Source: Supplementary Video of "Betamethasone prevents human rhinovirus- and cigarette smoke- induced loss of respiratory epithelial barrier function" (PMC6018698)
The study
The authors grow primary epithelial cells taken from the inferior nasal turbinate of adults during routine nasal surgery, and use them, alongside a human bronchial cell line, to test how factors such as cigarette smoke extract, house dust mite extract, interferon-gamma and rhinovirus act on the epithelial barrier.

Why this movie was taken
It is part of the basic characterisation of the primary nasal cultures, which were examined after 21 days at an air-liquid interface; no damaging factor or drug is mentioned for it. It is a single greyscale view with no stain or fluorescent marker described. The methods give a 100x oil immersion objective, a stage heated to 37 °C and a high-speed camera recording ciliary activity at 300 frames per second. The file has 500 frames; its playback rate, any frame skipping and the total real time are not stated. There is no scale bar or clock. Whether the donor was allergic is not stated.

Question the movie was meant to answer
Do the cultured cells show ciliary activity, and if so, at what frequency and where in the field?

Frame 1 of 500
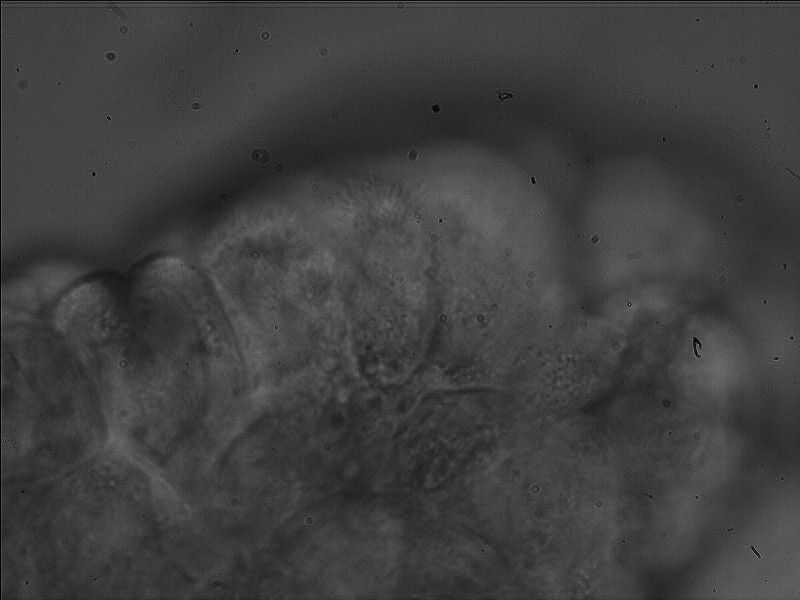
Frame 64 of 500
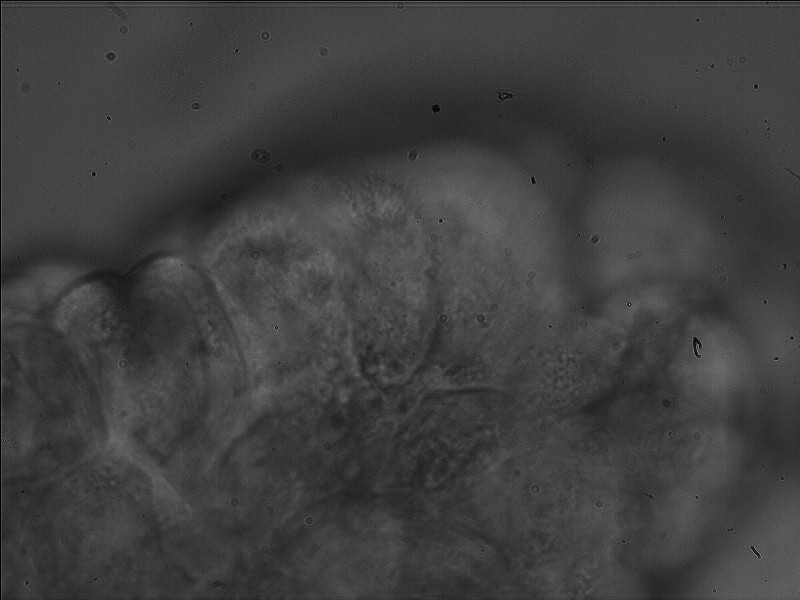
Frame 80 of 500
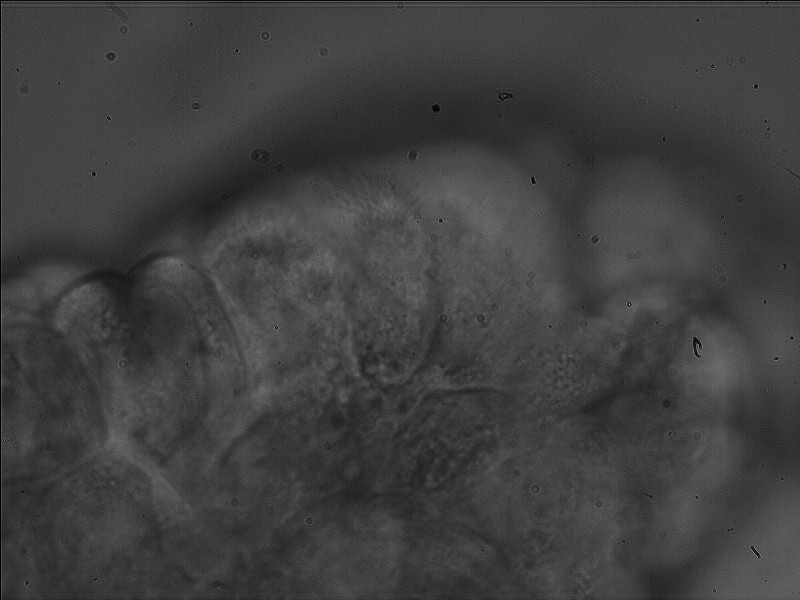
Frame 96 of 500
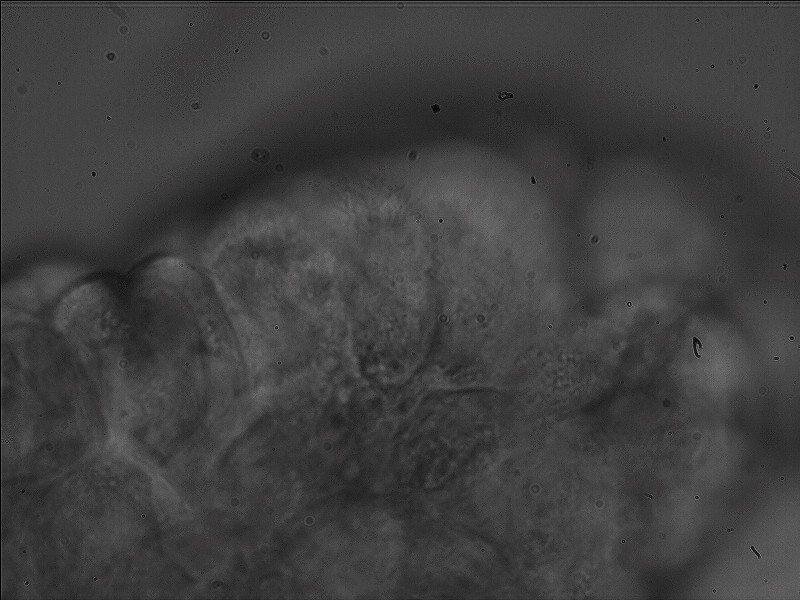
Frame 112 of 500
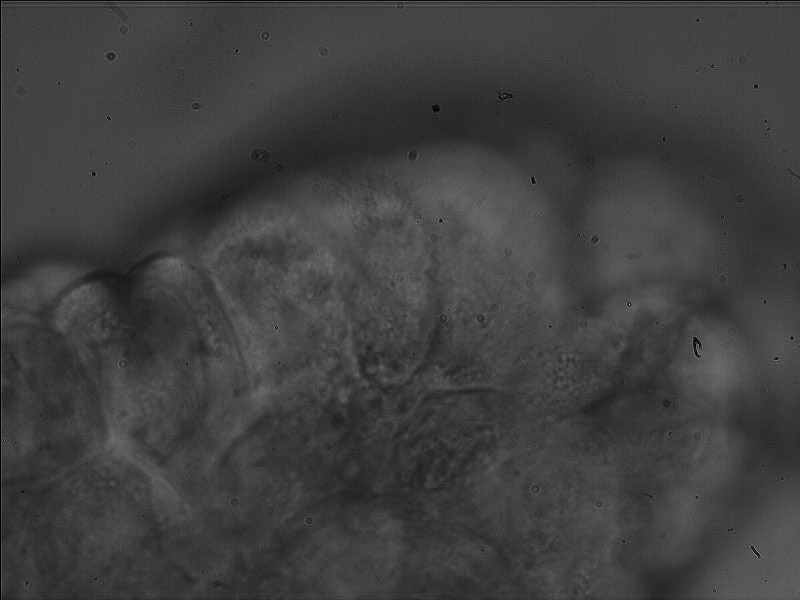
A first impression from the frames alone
A cell with no visible stroke carries its own faint rhythm near 15 Hz. The frames show a palisade-like fringe whose outline holds still. The earlier notes record a brightness variation well under 1% near 15 Hz in this cell in every stretch, but not in comparable cells nearby. The rate is neither the tuft's 11.5 Hz nor its 9 to 10 Hz, nor twice either, so passive shaking by the tuft or lamp flicker is unlikely. I infer that cilia above or below the focal plane shade or tug this cell. If so, visual scoring would call an active cell inactive, and the fastest beat in the field would be the one nobody can see. Low-amplitude vibration of the short fringe itself remains possible. The frequency assumes consecutive frames at 300 per second.

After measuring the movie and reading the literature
A still-looking nasal cell flickers at 15 Hz
In one movie, one nasal cell with no visible cilia movement gets very slightly brighter and darker about 15 times a second, probably because cilia just out of focus are beating over or under it, though no such cilia were seen.

What cannot be tested comes first: there is one movie, one focal plane and no stain, so the source of the rhythm is not seen. What follows concerns one cell.

The observation holds. Next to the beating tuft sits a cell with a short, palisade-like fringe that looks still. After correction for whole-frame brightness its body varies at 15.0 Hz by 0.03%. Among 11 outlined cell regions it alone exceeds five times background, at 18 times; the adjoining left cell reaches 3.0 and the other nine 0.5 to 2.6. The peak is present in 4 of 4 quarters, though weak in the first 50 frames. Of 48 separate windows, the four above fivefold all lie on this cell, its rim or its border with the tuft. The patch appears at 14.4 to 15.6 Hz and not at 12.6 or 18.6 Hz. One correction: it also covers the dark rim and the edge of the left neighbour, with opposite sign, so it does not respect cell borders.

What changes is mainly brightness, not position. The signal lies at coarse spatial scales, unlike the in-focus tuft, and rigid displacement explains at most 5% of it. Body texture does not move above background, while an inserted 0.03-pixel shift was recovered. Against a perfectly still fringe, its tips move 0.004 pixel, just above background; a cell without the rhythm shows as much. Field jitter marks edges across the picture, whereas this patch is local. The tuft beats at 11.4 and 9.6 Hz with no 15 Hz peak, so it is not shaking the cell.

The likeliest cause is cilia beating out of focus, at about 80%. The real tuft, blurred by computer, leaves 0.039% at its own frequency, against 0.040% here. That shows the size is plausible, not the cause, and it does not reproduce the opposite-sign rim. Axial bulging of the cell, or fringe vibration too small to resolve, remains possible. Whether the cilia belong to this cell or to one above or below it is unknown, so 'an active cell would be called inactive' stays open. The 'tug' idea is not supported.

The paper gives 12 to 14 Hz and calls the movie normal; Figures 1 to 4 show only barrier curves. Reading nasal ciliary frequency from defocused light is already published (PMC9534876), as are frequency maps from brightness (PMC3607980) and focus problems in airway cultures (PMC10394421). Only this instance is new. It cautions that one focal plane can miss a rhythm. Frequencies assume consecutive frames at 300 per second.

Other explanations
1. Low-amplitude or axial vibration of the short fringe itself, about 8%. For: marginal 0.004 px tip motion. Against: the same size occurs in a cell without the brightness signal, fine-scale power is low, and the signal extends over body and rim.
2. Rhythmic axial bulging of an out-of-focus cell surface, about 6%. It would also give body and rim opposite signs; not excluded, and untestable without a focal stack.
3. Stage or camera vibration, about 3%. For: the field jitters at 16.8, 48.6, 63.6 and 149.4 Hz. Against: those lines mark edges across the field; 15 Hz is local and does not follow image gradients.
4. Passive shaking by the visible tuft, about 2%. Tuft 11.4 and 9.6 Hz, no 15 Hz peak; the cell has almost nothing at 11 Hz (0.0066% against 0.0058% background).
5. Lamp flicker or noise, about 1%. Survives whole-frame normalisation, changes sign within the patch, found in 4 of 4 quarters, no clear peak in medium.

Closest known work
Nearest opened: PMC9534876 (passages). Same: ciliary frequency in the human nose read from defocused light, with spectral peaks at 7.3 and 9.7 Hz and none away from ciliated mucosa. Differs: laser speckle over 1.2 mm of mucosa through an endoscope, not a single cell in transmitted light.
PMC3607980, ciliaFA (passages). Same: frequency from brightness of small regions by Fourier transform, with a per-region map; notes immotile cilia may not be visible to the observer in multilayered cultures. Differs: no still-looking cell with a hidden rhythm in the passages read.
PMC10394421 (passages). Same: pixel-spectrum frequency and coverage maps in airway cultures; says it can be challenging to get all ciliated cells in one focal plane. Differs: blur is handled as a quality warning.
PMC4518898 (abstract opening only): automatic detection of beating nasal cilia.
Left as new: only the instance, a single cell-sized patch at 15 Hz beside a tuft at 11.4 and 9.6 Hz.

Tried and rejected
- 16 px block power maps with a fixed display range: saturated.
- Smooth-image displacement fits suggested 0.045 px motion at the dark rim. They confuse brightness with motion; the rim has too little texture for the cleaner test, so real motion of the out-of-focus rim is not excluded.
- Wide-band displacement lock-in: contaminated by 16.8 Hz field jitter. Replaced by spectra at 14.2-15.8 Hz with jitter regressed out.
- Wide-band coherence between regions: surrogates reach 0.5-0.8, so weak.
- The 216-window scan uses overlapping windows. Replaced by 48 separate ones.
- The 30 Hz harmonic as proof of a ciliary stroke: dropped, since another cell reaches 3.8x there.

